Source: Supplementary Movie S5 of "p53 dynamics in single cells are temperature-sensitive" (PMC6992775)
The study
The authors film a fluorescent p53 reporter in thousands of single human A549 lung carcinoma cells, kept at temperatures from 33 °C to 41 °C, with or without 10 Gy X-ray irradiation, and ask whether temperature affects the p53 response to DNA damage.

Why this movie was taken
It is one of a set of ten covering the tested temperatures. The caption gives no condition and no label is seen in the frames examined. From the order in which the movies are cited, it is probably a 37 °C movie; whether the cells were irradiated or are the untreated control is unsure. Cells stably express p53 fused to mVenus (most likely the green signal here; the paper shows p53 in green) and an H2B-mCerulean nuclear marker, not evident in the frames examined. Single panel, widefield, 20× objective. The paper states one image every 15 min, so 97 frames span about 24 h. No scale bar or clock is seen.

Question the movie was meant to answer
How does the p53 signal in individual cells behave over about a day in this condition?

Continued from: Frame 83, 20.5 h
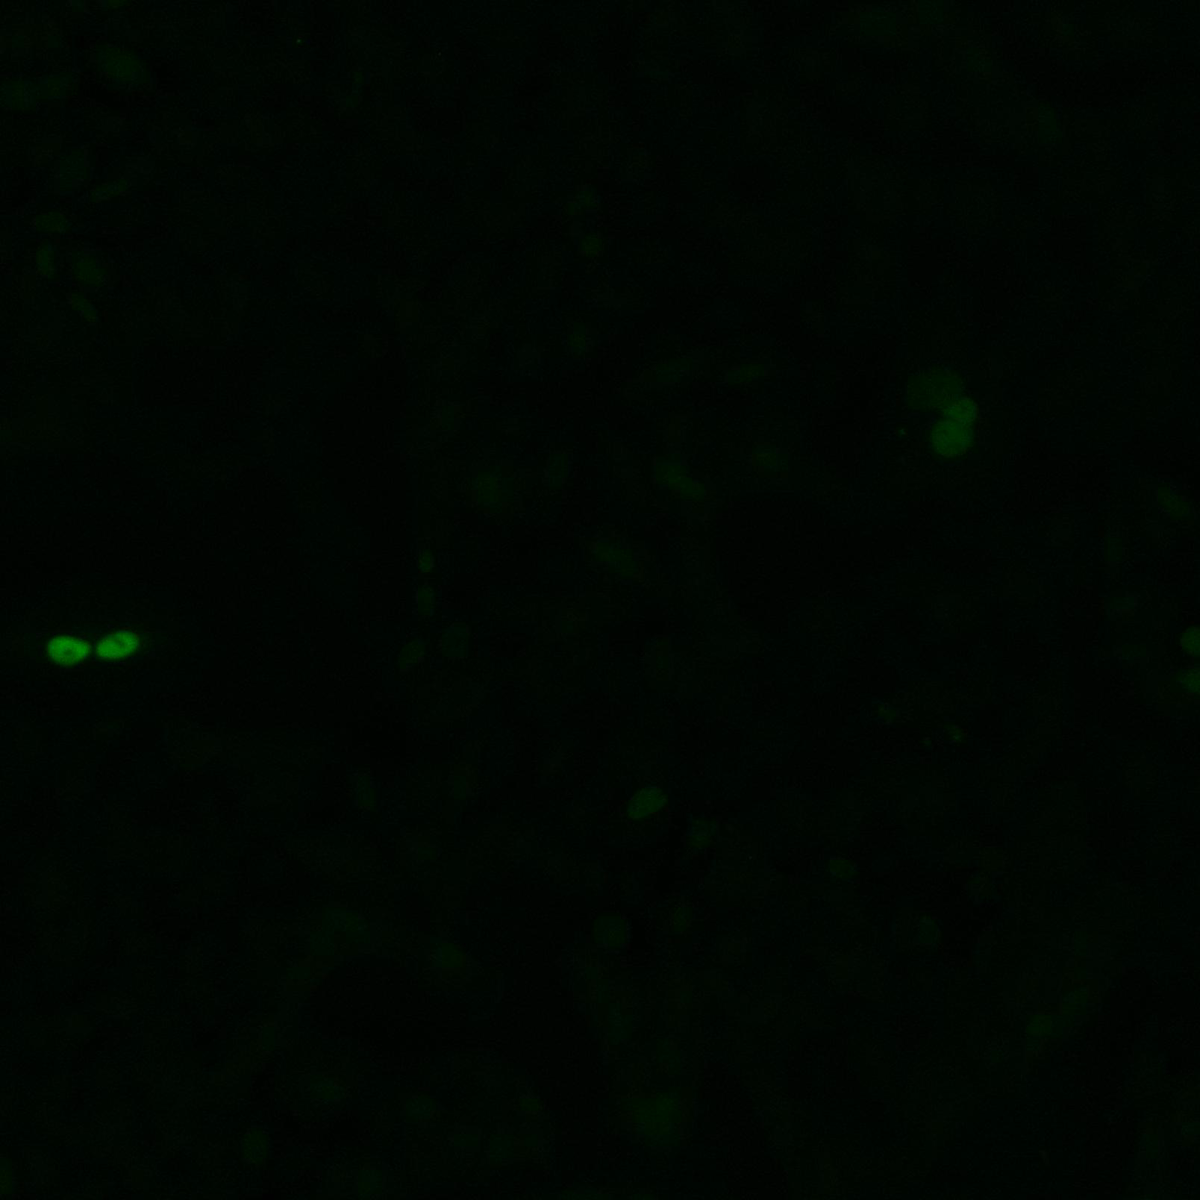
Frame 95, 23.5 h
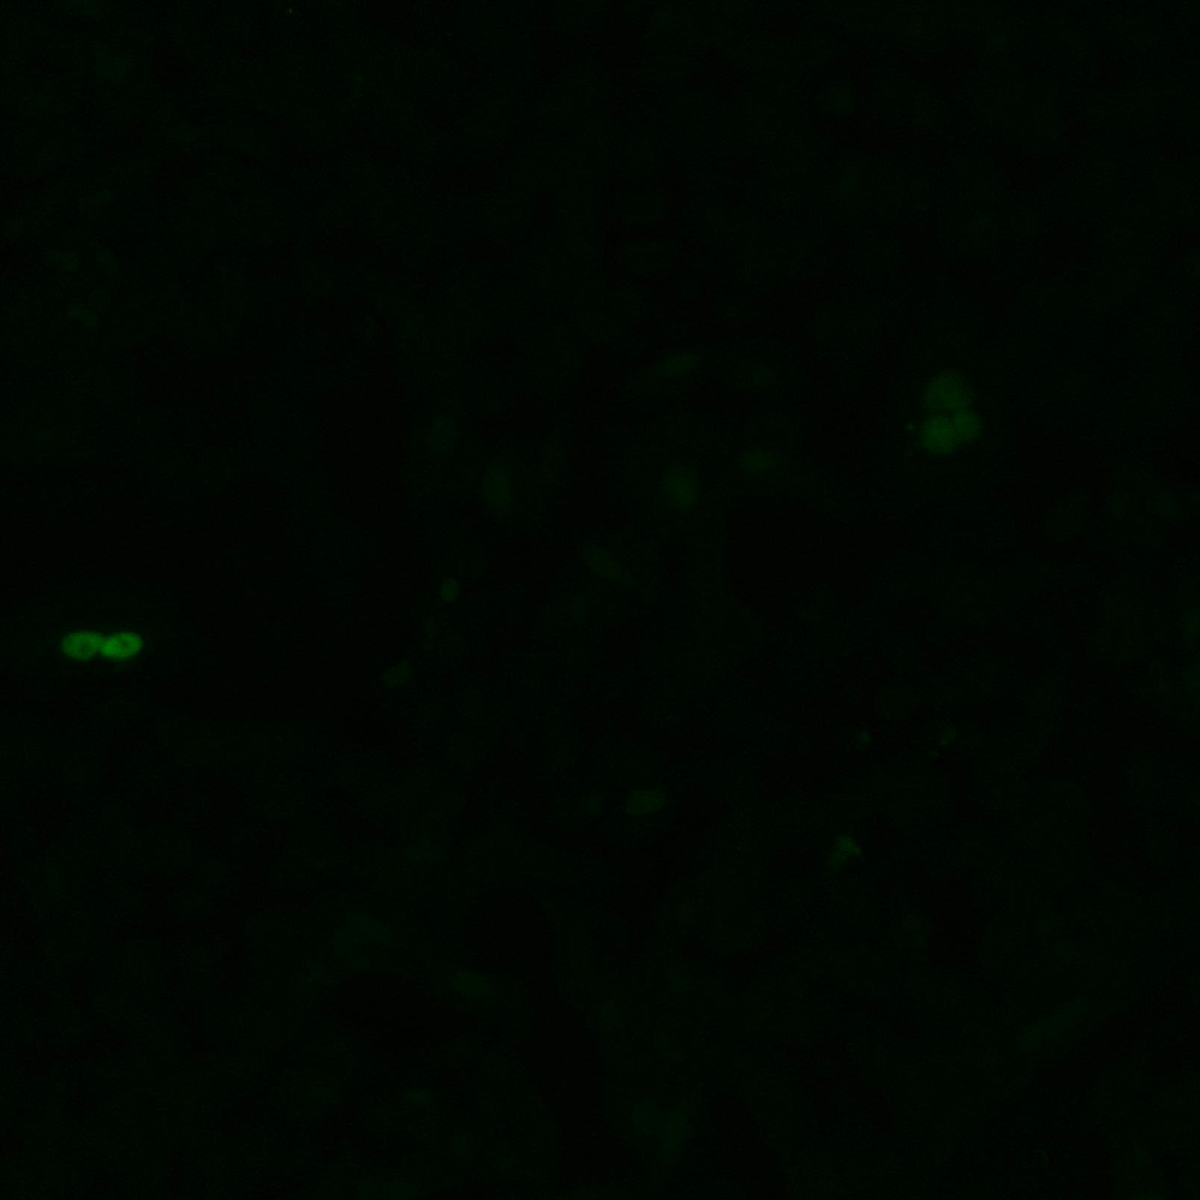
The bright pair holds nearly level until about 21.2 h, then loses p53 again, roughly a third of its signal by 23.5 h, so degradation once more outpaces synthesis. From about 22 h the left nucleus falls further than the right, ending about a fifth dimmer, as they close their gap and touch again. Unequal loss would suit two attached cells, but the left nucleus also shrinks and may be tilted or defocused, so a shared cytoplasm is not excluded. The lower-centre nucleus also fades, so bleaching or focus may contribute to the decline.

The multinucleate cell reaches another low near 22.0 h and its nuclei then brighten once more by about a quarter. Recovery here while the pair dims again argues for separate p53 dynamics in the two cells.

The rest of the culture stays low in p53 while division continues. A cell left of centre splits by 21.5 h and paired bodies appear at the right edge by 22.0 h. Two upper-centre neighbours are both round at 22.5 h; one divides by 22.8 h and the other by 23.0 h.

Over nearly a day, no shared pulse appears, and the untreated reading remains likeliest.

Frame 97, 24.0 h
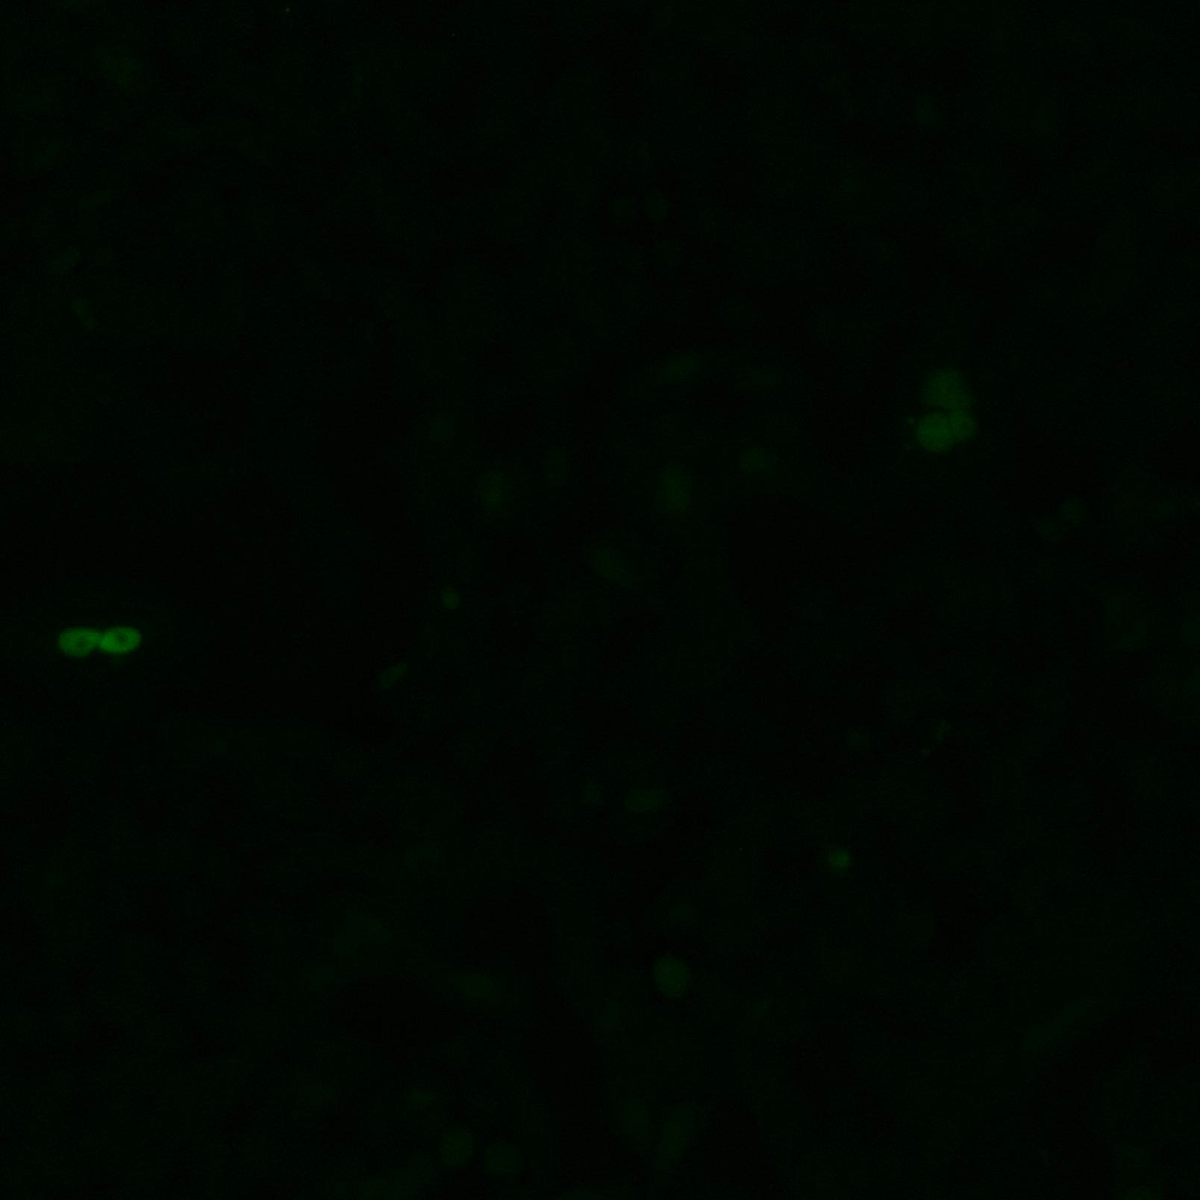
The culture ends the day still cycling with p53 low. A right-side cell is round at 23.8 h and becomes two small bodies by 24.0 h. An upper-centre cell and one near the lower edge probably divide in the same interval, and a lower-centre cell rounds into a fresh disc. None shows a p53 surge. A small spread cell at lower right becomes compact by 23.8 h and stays so; its signal gathers as its shape changes, so this need not mean more p53.

The bright pair dims a little further in both nuclei, while their contact and probable nucleoli persist. The right nucleus now loses more, so the gap between them narrows and gives no support to two separate cells. p53 loss probably continues, although focus or bleaching may contribute, and the pair still exceeds ordinary cells by far. The multinucleate cell's nuclei edge upward, possibly toward a sixth peak.

Across 24 h, most cells keep p53 low and many divide, with no shared pulse. That makes an untreated culture the likeliest reading. Two exceptions, probably a binucleate and a multinucleate cell, show a single sustained episode and repeated pulses respectively, for reasons that remain unknown.

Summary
A549 cells set p53 by balancing synthesis against MDM2-driven degradation. DNA damage normally stabilises p53, which then induces MDM2 and Wip1 to bring it back down. Here most cells hold p53–mVenus near background all day. A few nuclei brighten and fade individually in the first 4 h, and no shared rise follows. From the first hour to 24 h, cells round up and form paired daughters, often within about half an hour. Reporter spreads through the rounded cells, as expected once the nuclear envelope breaks down, and daughters fade without a p53 surge.

Two groups of nuclei differ, each inside one faint, spread cytoplasm. A touching pair, probably one binucleate cell, gains signal fastest from 3 h, stays high from about 7 to 16 h, falls to about half by 19 h, pauses, then falls again after 21 h. A cluster of three nuclei at the right, probably one multinucleate cell, instead rises and falls repeatedly, with peaks near 1.5, 5.8, 9.8, 13.5 and 18.8 h. Neither cell divides.

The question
The movie answers this largely. Most cells keep p53 low for 24 h, with no synchronous pulse; the frames at 0.0, 5.2, 10.8, 17.5 and 24.0 h show this. In companion movies S4, S6 and S10 most nuclei brighten strongly within 3 h, whereas S3 and S7 lack such a rise, so the set seems to contain treated and untreated cultures and this one matches the untreated kind. Continued division, as at 4.8–5.2 h and 23.8–24.0 h, agrees, although the condition is unlabelled. Individual cells still have p53 dynamics of their own: one makes a single long episode (bright at 5.2 and 10.8 h, lower at 17.5 h, much lower at 24.0 h) and one pulses about every 4–5 h. Small sporadic pulses in dim cells could be missed, because the nuclear marker is not visible and ordinary cells were not tracked. The pair's brightest parts reach the detector ceiling during the plateau, so a higher peak there would be hidden. One movie cannot test the effect of temperature.

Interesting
First, the bright pair sustains p53 without dividing. Failed cytokinesis activates the PIDDosome, which leads to MDM2 cleavage in A549 cells (PMC5287111); damage or high reporter expression are alternatives. I am confident of the sustained signal and later fall, but unsure of the cause. Membrane and centrosome labels, staining for p21, γH2AX and cleaved MDM2, and PIDD1 knockout would separate these.

Second, the multinucleate cell pulses while the pair does not. The first, fourth and fifth peaks are followed by large falls, but the dips near 7 and 11 h are shallow, so I am confident of repeated pulsing and less so of its regularity. Persistent DNA damage could re-trigger p53 in other studies' cells and perhaps here. A 53BP1 reporter together with an ATM inhibitor would test it.

Third, a large cell left of centre divides into three at 18.0 h and leaves four small nuclei. A tripolar spindle with extra centrosomes is my guess. Centrosome and chromatin labels would show the spindle, and longer filming would show whether its progeny raise p53.

Fourth, interphase nuclei look fainter by 17.5–24.0 h than at 0.0 h. Mild handling stress that later resolves is possible, but focus drift, crowding or bleaching is at least as likely, and my confidence in a biological cause is low. Comparing p53–mVenus with a constitutive mVenus control, and imaging less often, would test it.

